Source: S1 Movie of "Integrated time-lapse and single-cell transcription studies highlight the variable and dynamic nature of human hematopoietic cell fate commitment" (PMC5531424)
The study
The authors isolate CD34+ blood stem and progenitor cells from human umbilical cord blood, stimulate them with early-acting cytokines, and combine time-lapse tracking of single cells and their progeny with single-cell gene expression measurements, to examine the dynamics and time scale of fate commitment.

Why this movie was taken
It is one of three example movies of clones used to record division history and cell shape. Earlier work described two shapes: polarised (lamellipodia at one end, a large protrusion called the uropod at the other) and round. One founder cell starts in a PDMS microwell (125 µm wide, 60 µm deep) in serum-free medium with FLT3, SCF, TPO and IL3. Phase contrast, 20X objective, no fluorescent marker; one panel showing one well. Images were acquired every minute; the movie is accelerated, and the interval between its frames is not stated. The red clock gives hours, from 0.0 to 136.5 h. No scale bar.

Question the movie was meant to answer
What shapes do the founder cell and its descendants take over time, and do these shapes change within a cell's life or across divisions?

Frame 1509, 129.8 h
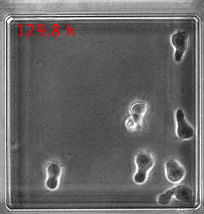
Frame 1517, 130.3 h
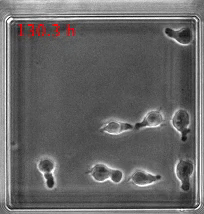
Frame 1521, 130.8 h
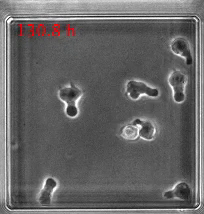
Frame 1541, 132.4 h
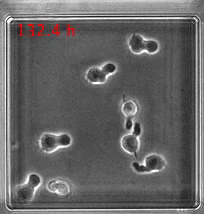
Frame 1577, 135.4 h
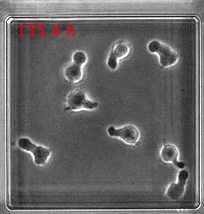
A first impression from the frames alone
One sister pair stays joined at its uropods for about 14 h while both cells crawl and turn. Seen: in the sampled frames the two sisters keep their uropods touching or nearly touching from about 122.8 h to the end, apart from times when their bodies overlap. They do so at 128.7, 130.3, 132.4, 132.6, 135.4 and 136.5 h. They move across the well as a unit and stay together when other cells crowd them. The first pair parted after about 4 h, most later pairs within about 2 h, and unrelated cells that meet disperse. At 132.6 h the uropods seem to face each other across a narrow gap, while at 132.4 h they lie side by side, so the link bends and is not a fixed face-to-face contact. Inference: a delayed abscission bridge or a thin membrane tether fits at least as well as broad uropod adhesion. If cytoplasm is shared, the two cells would not be independent units in a clone-based fate analysis.

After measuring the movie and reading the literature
One sister pair stays tail-linked for 14 hours
In one of seven divisions in a single clone, two newborn human blood progenitor cells stayed together tail to tail in every sampled frame for at least 14 hours, while the other six sister pairs parted within about half an hour to four and a half hours; for nearly nine of those hours the joint sat at one fixed spot.

First, what is missing: the nature of the link could not be tested, nor could the pair be followed at less than 15.5 min spacing. An automatic control for contact among other cells was not discriminating: the pair formed one clump in 36 of 36 frames, but another oversized clump was present in 25 of 36.

When a progenitor in this well divides, the daughters round up, polarise and usually stay in contact, often tail to tail, before crawling off. In six of seven divisions this lasted 0.5, 0.5, 0.8, 1.3, 1.3 and 4.4 h. In the seventh, born at 122.3 h, the sisters were together in 57 of 57 sampled frames until the movie ended 14.4 h later. In the 46 frames where both tips could be marked they were never more than 7.3 µm apart. The founder moved about 26 µm between sampled frames, and the first sisters, once parted, were within 32 µm in about 10% of frames, so chance does not explain the pairing. By eye no other tail-to-tail pair was kept over consecutive frames.

The first reader's account needs one correction. From 126.1 to 134.9 h the junction stayed at one place (SD about 2 µm) while both bodies swung around it. A dark-pixel count finds the same site, dark in 77% of frames then and 0-7% in other intervals. Single cells in this clone also seem to park their uropods for hours, with sites as steady or steadier. A shared anchor could therefore account for much of the 14 h. The pair travelled joined for about 3.8 h before, which the founder pair's 4.4 h also reached, and about 1.6 h after. Leaving the spot together is the best evidence, seen in 7 frames, for a direct link that lasted.

Adhesion between uropods and an unresolved bridge both remain open. CD34+ uropods carry CD43, CD44 and flotillins and CD133, which suits adhesion; the start at division suits a bridge. Halos hide the gap. Shared cytoplasm and any effect on fate are conjecture.

S2 and S3 cannot fairly test it. The source paper's text passages and Figs 2-4 and S4-S6 score shape, cycle length and CD133, not contact. Searches found no such case in CD34+ sisters, but delayed abscission and adhesive uropods are known kinds. This is one pair of seven in one clone. Midbody labelling or dye exchange, and link times from one-minute originals of more clones, would decide.

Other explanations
1. Shared floor anchor only for the middle 9 h, with ordinary links or contact around it. For: fixed junction and other fixed spots in the clone; the early joined travel (3.8 h) is within the range of the founder pair. Against: the two left the spot together after 135 h and stayed joined for the last 1.6 h (7 frames). About 20%.
2. Unresolved abscission bridge or membrane tether. For: starts at division, flexible, tip marks never beyond 7.3 µm. Against: no strand or midbody resolved; tips also lie side by side (1531, 1540). About 30%.
3. Uropod-uropod adhesion. For: CD43, CD44 and flotillins are concentrated in CD34+ uropods, CD133 too. Against: no lasting tail-to-tail contact of unrelated cells by eye, although such cells touch often. About 45%.
4. Chance re-meeting or identity swap: 57 of 57 against 10-19% expected; swaps in crowded frames (1534, 1588) cannot be strictly excluded. Less than 5%.
5. Display or splice artefact: no repeated decoded frames, walls steady. Less than 1%.

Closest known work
Nearest opened: PMC5531424 (source): same movie, polarised CD34+ cells and similar shape histories of sisters; it does not report a physical link or fixed uropods in what I read.
PMC2794375 (passages opened): cord blood CD34+ uropods hold flotillins, moesin, CD43, CD44; gives candidate molecules, no sister link found.
PMC4620509 (passages opened): CD34+ cells on stroma, with cited uropod-stroma contact and transfer; partner differs, no post-division link.
PMC9519589 and PMC7663432 (queried only): no match for contact, attached, uropod, or abscission.
PMC8699595, PMC4855533 (listing only): chromatin in the bridge delays abscission. PMC9669650 (listing only): stable germline bridges.
Left as new: one case of a link of at least 14 h between crawling CD34+ sisters, with its junction fixed for about 9 h. Ten title-and-abstract searches found no such report.

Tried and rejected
Background-subtracted persistence map gave ghost rings of long-parked round cells; first raw-threshold map was swamped by dark walls; replaced by an interior-only map from frame 640. In that map single-cell sites reach higher persistence (up to 1.00 in 4.6 h windows) than the pair's site (0.71 over 8.8 h), so the fixed spot is not special to the pair. No distinct floor mark was evident at the anchor. No strand could be resolved in the gap. The automatic clump control was not discriminating.

